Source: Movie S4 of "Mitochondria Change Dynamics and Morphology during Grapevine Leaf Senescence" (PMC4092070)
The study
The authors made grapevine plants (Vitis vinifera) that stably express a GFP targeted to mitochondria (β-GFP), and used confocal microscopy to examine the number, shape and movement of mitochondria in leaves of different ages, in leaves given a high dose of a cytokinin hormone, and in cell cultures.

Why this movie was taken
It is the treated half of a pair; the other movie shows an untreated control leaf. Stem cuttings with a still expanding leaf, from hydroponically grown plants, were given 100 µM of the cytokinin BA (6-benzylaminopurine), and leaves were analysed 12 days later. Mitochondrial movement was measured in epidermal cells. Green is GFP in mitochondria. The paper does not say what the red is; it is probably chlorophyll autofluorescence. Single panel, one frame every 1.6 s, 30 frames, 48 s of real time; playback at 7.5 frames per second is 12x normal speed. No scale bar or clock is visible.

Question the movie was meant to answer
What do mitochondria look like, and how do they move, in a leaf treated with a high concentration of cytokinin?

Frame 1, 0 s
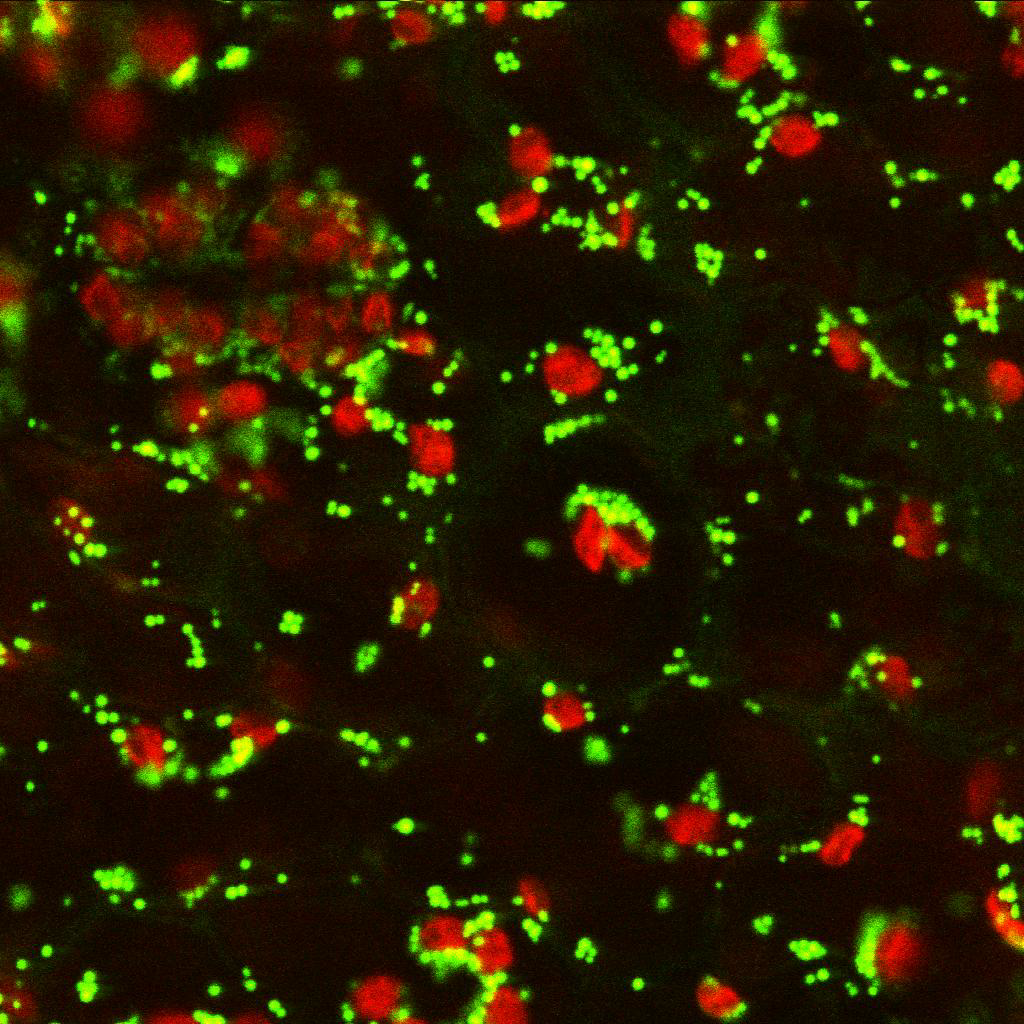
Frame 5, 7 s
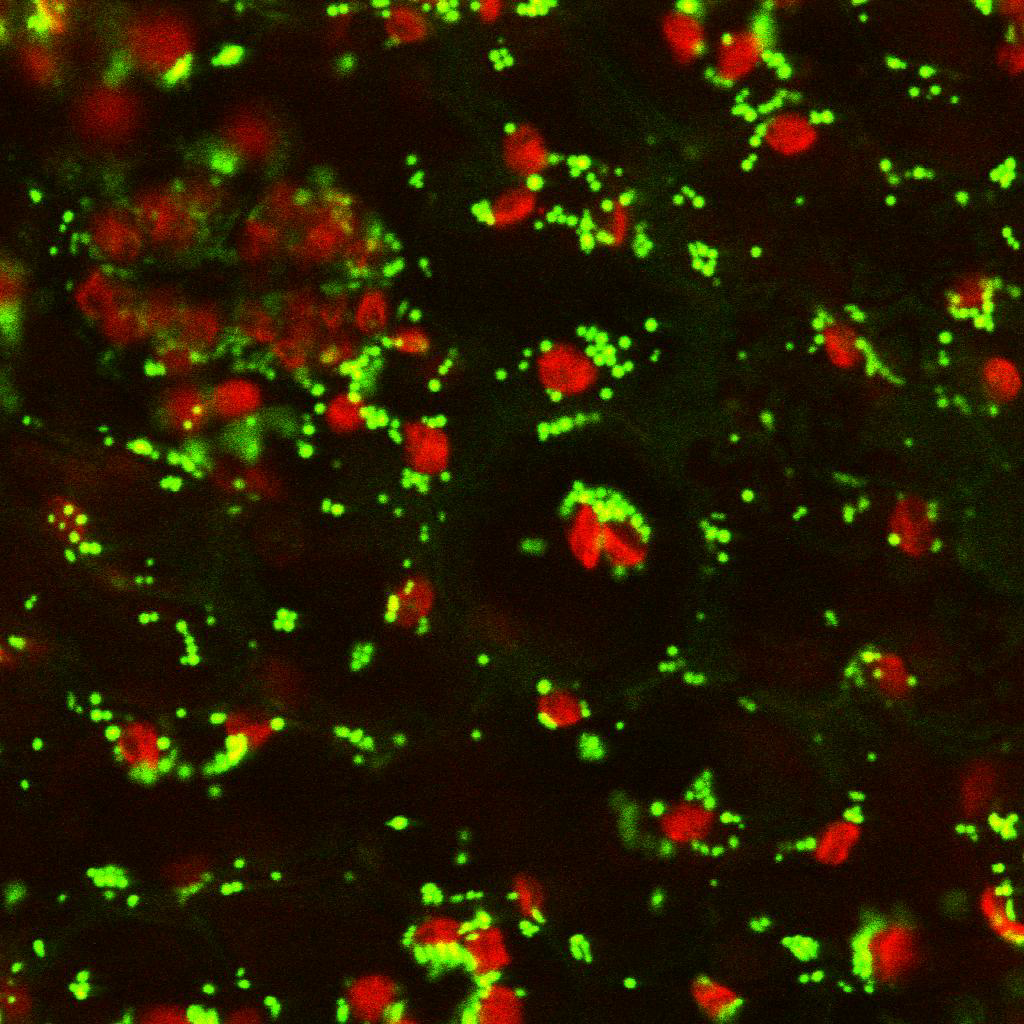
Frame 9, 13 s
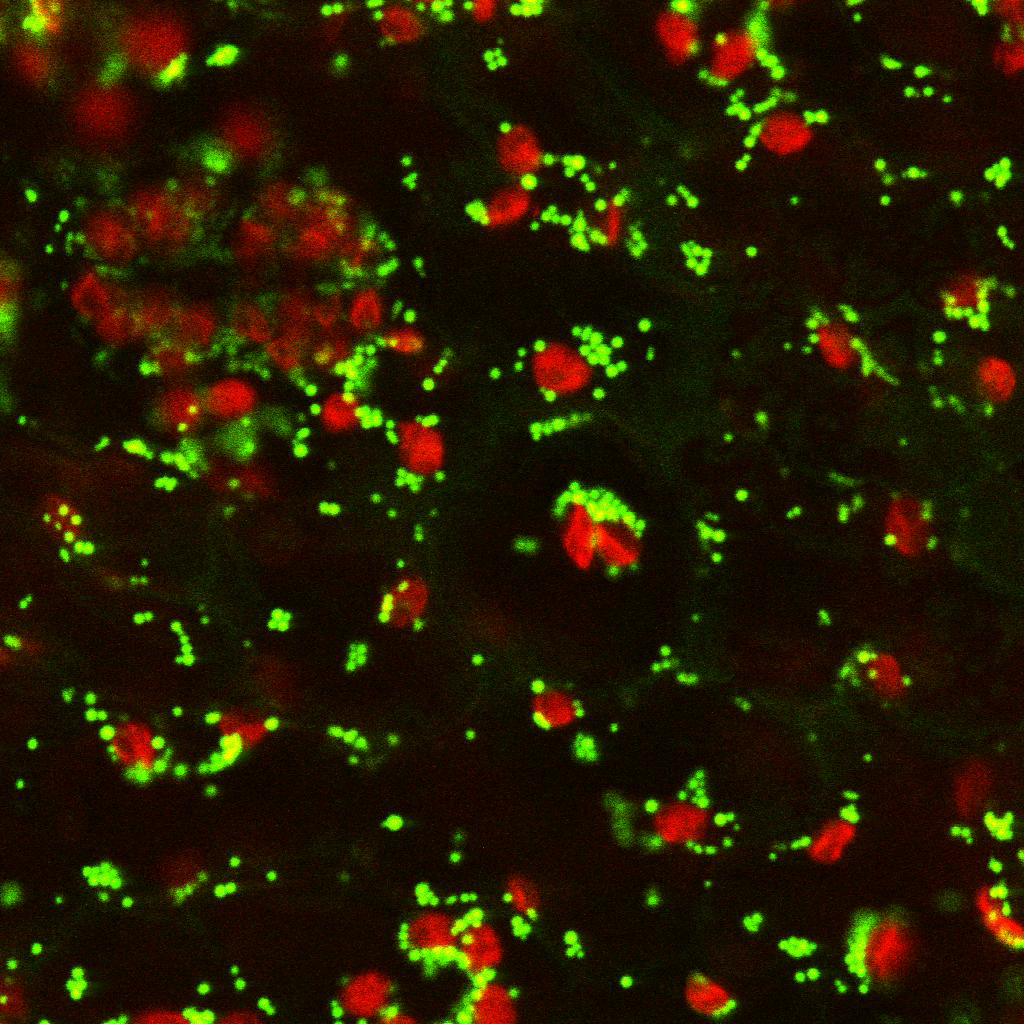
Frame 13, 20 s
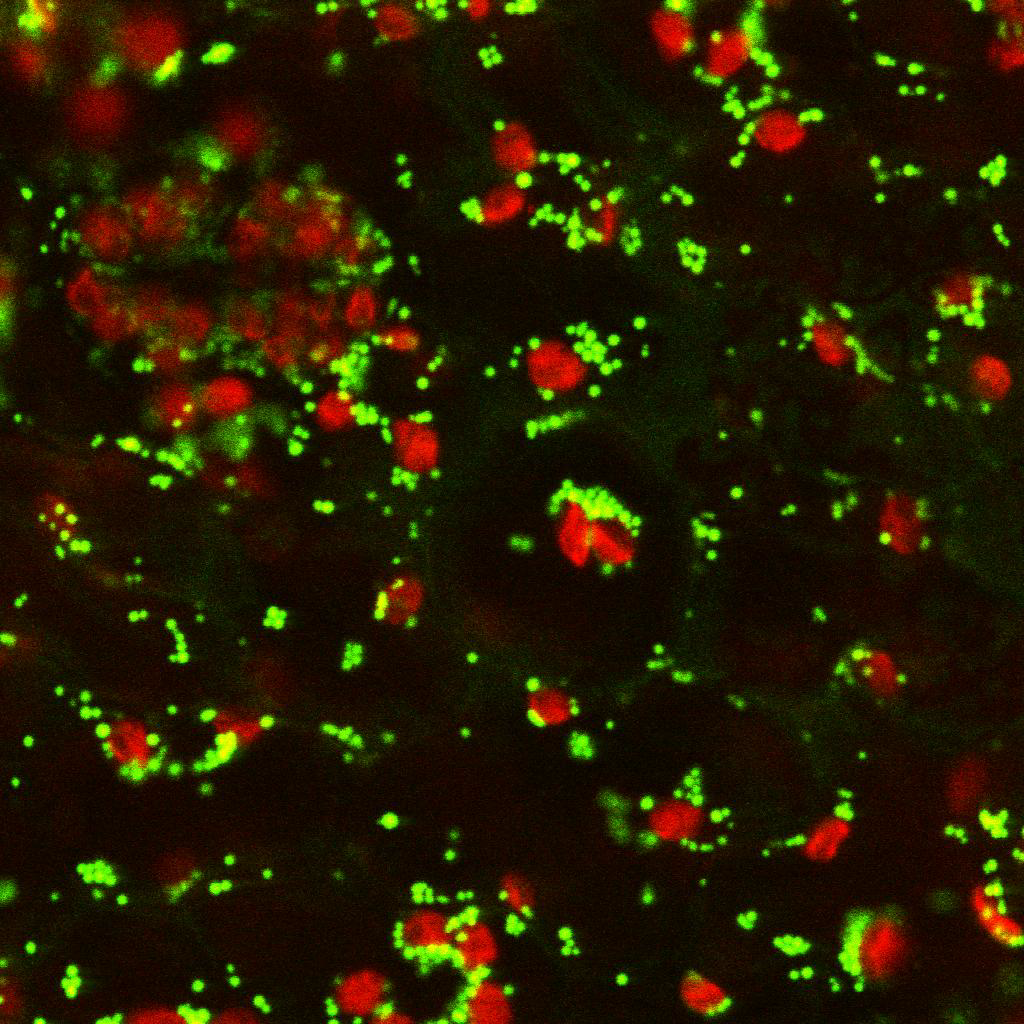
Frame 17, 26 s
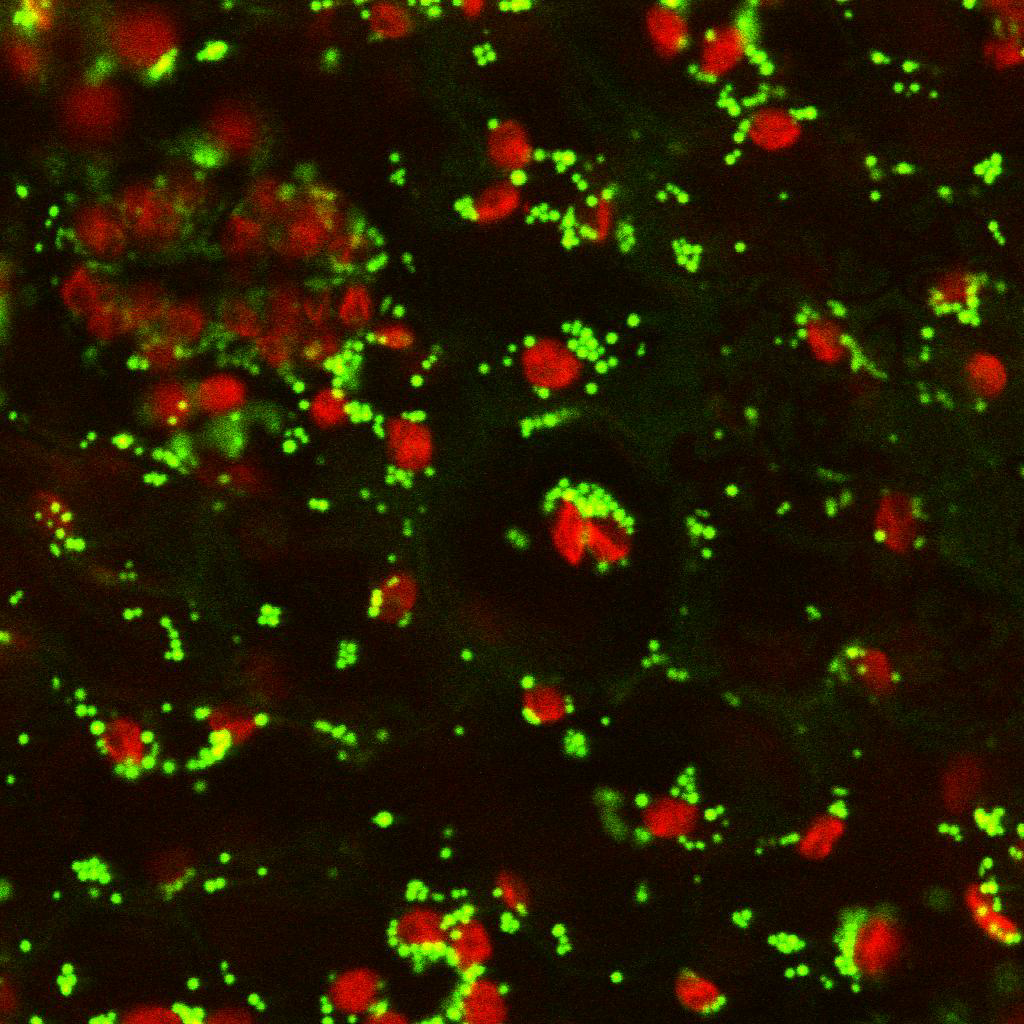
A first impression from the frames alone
A two-bead body turns in one direction after a quiet start instead of wobbling back and forth. Seen: the long axis of this body is nearly level for about the first 15 s. It then tilts progressively at about 20-33 s, is steep by 36-40 s, near vertical at 45 s, and past vertical to the opposite tilt at 46-48 s. By eye every clear change has the same sense, and the total exceeds a right angle. The body also looks slightly closer to the plastid pair at the end and less dim than at the start. The notes call this jostling. Inference: thermal rotation should reverse often, so a one-way turn after a quiet start could mean a relaxing tether, a weak residual pull, local flow around the plastid pair, or a body swinging into the focal plane. A random walk can also look one-way in a single 48 s record, so this is a lead.

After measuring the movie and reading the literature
A paired mitochondrion swings around one still bead
In a hormone-treated grapevine leaf, one dumbbell-shaped mitochondrion (or two stuck together) stays nearly still and then swings through more than a right angle around one bead that does not move, in irregular jerks with backward steps, so the turn need not be driven.

One body, 1 of 21 fitted doublets in this movie and none in the three others, makes a clean swing about one bead. What drives it is untested: no inhibitor, marker or longer record exists, and the available test of direction is weak.

The turn is real, but it is not one-way. After drift correction, the axis of the two-bead body beside the capped plastid pair holds between 165 and 179 degrees for 14 frames, about 21 s, then falls to 42 degrees by frame 30, a net turn of 123 degrees. The quiet start stands up to permutation (p=0.001), though it was noticed before it was tested. The claim that every clear change has the same sense fails: 13 of 28 steps go the other way, the body turns back 15 degrees over frames 20-23, and half of the net turn is one 61-degree jump. Random step signs give as large a net turn 8% of the time, and mean squared angular change grows about linearly with lag (slope 0.86-0.92). That is what the first reader said would refute directed turning, but 30 frames cannot settle it.

The more informative result is where the body turns. One bead stays within 0.58 px while the other travels along an arc at constant spacing near 10.8 px. The same angles simulated with a free centre never reproduce this; an end pivot does in 99.5% of runs. In the quiet phase neither bead moves enough to locate a pivot. Swinging into focus is ruled out as the cause. The brightening is refocusing at constant total signal, and the approach to the plastids is the swing itself, ending with the free bead 25 px away.

My explanation is a hinge-like hold at one bead with an undirected walk, confined at first and freer later. The still bead is seen; the attachment, its partner, the release and the passive driving are inferred. Two touching mitochondria, one rolling round the other, would look the same. A brief pull at frames 28-29 is not excluded.

Another doublet turns 54 degrees the opposite way, but its larger bead moves too. The control has proportionally more large turns (14 of 39 against 11 of 95), with translation, so nothing here ties turning to the hormone.

The source paper gives centroid speeds and volumes only. Actin-independent wiggling of plant mitochondria (PMC7935954) and attachment to ER in leaf epidermis (PMC7125145) are published, and a tethered, wiggling mitochondrion follows from both. This is one small, clean example of a known kind.

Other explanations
1. Some directed turning by a residual pull or flow (0.35, the complement of undirected). For: net -123 deg, 61-deg jump, p=0.08 is not a clean rejection. Against: 13 of 28 steps positive, lag slope below 1; another doublet in the same movie turns the other way (+54 deg). A brief pull on the free bead at frames 28-29 is not excluded.
2. A tether that loosens or changes (about 0.4; compatible with the best explanation). For: step size rises after frame 14, p=0.001. Against: no marker, one body, break first picked by eye.
3. Two separate mitochondria, one rolling around a fixed neighbour (about 0.4; also compatible). Constant spacing fits adhered spheres as well as one constricted organelle; the images cannot separate them.
4. Swinging into the focal plane: excluded as the cause of the turn, because spacing does not change while blur falls. Some other bodies sharpen while others blur, so field-wide refocusing or tilt is likely.
5. Drift or scan artefact: excluded for the whole turn; the still bead stays within 0.6 px and distorted frame 26 was left out.
6. Flow around the plastid pair: no support found, as one bead stays still while the other moves, but a local flow acting on a tethered body is not excluded.

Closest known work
Nearest: PMC7935954 (opened, passages read), Oikawa 2021: Arabidopsis mesophyll mitochondria show F-actin-independent wiggling, low speed and high angle change, mostly on chloroplasts, with unknown tethers suggested. Same: slow, local, undirected motion and a tether idea. Differs: it follows centroid paths, not the body axis or a fixed end. Left as new: one measured example of a swing about one still bead.
PMC7125145 (opened, passages read), White 2020: tobacco leaf mitochondria are physically attached to ER; 78% dragged ER under optical trapping with latrunculin. Same: physical tether in leaf epidermis. Differs: no spontaneous swing or axis measurement in the passages read.
PMC4585081 (opened, keyword search only): plant mitochondrial shape follows ER; no pivoting passage found.
PMC5638882 (opened, keyword search only): rod-shaped gold probes on cell membranes, in-plane rotation read as a sign of tethering; not mitochondria.
PMC10008531, PMC9467644, PMC13012880 (opened, keyword searches): no pivoting passage found; the last cites Oikawa for Brownian-type wiggling near chloroplasts.

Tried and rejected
Rotation about the centre (rejected). Out-of-plane swing (constant spacing). Brightening as biology (total signal flat).
Repeats in the same movie: of 21 doublets passing fit criteria (42 candidates, 3 lost), 3 turn through more than 45 deg and only the target has a clean end pivot; (645,243) has best t 0.65 with 1.25 px rms and (834,619) is near its centre, t 0.30. Several nearly still doublets also give t near +-1, so t alone is not diagnostic without a wide turn.
The track at 149,581 (+117 deg) is a third mitochondrion merging with a dim pair, not rotation. The doublet at 737,819 really turns +54 deg net with a 67-deg range, but its large bead moves too (1.89 px rms; small bead 2.43), so it is not a clean end pivot.
Net signs over 95 elongated tracks: 45 positive, 50 negative, some of them noise or merges. First run of the track scan failed on a library name and was rerun.

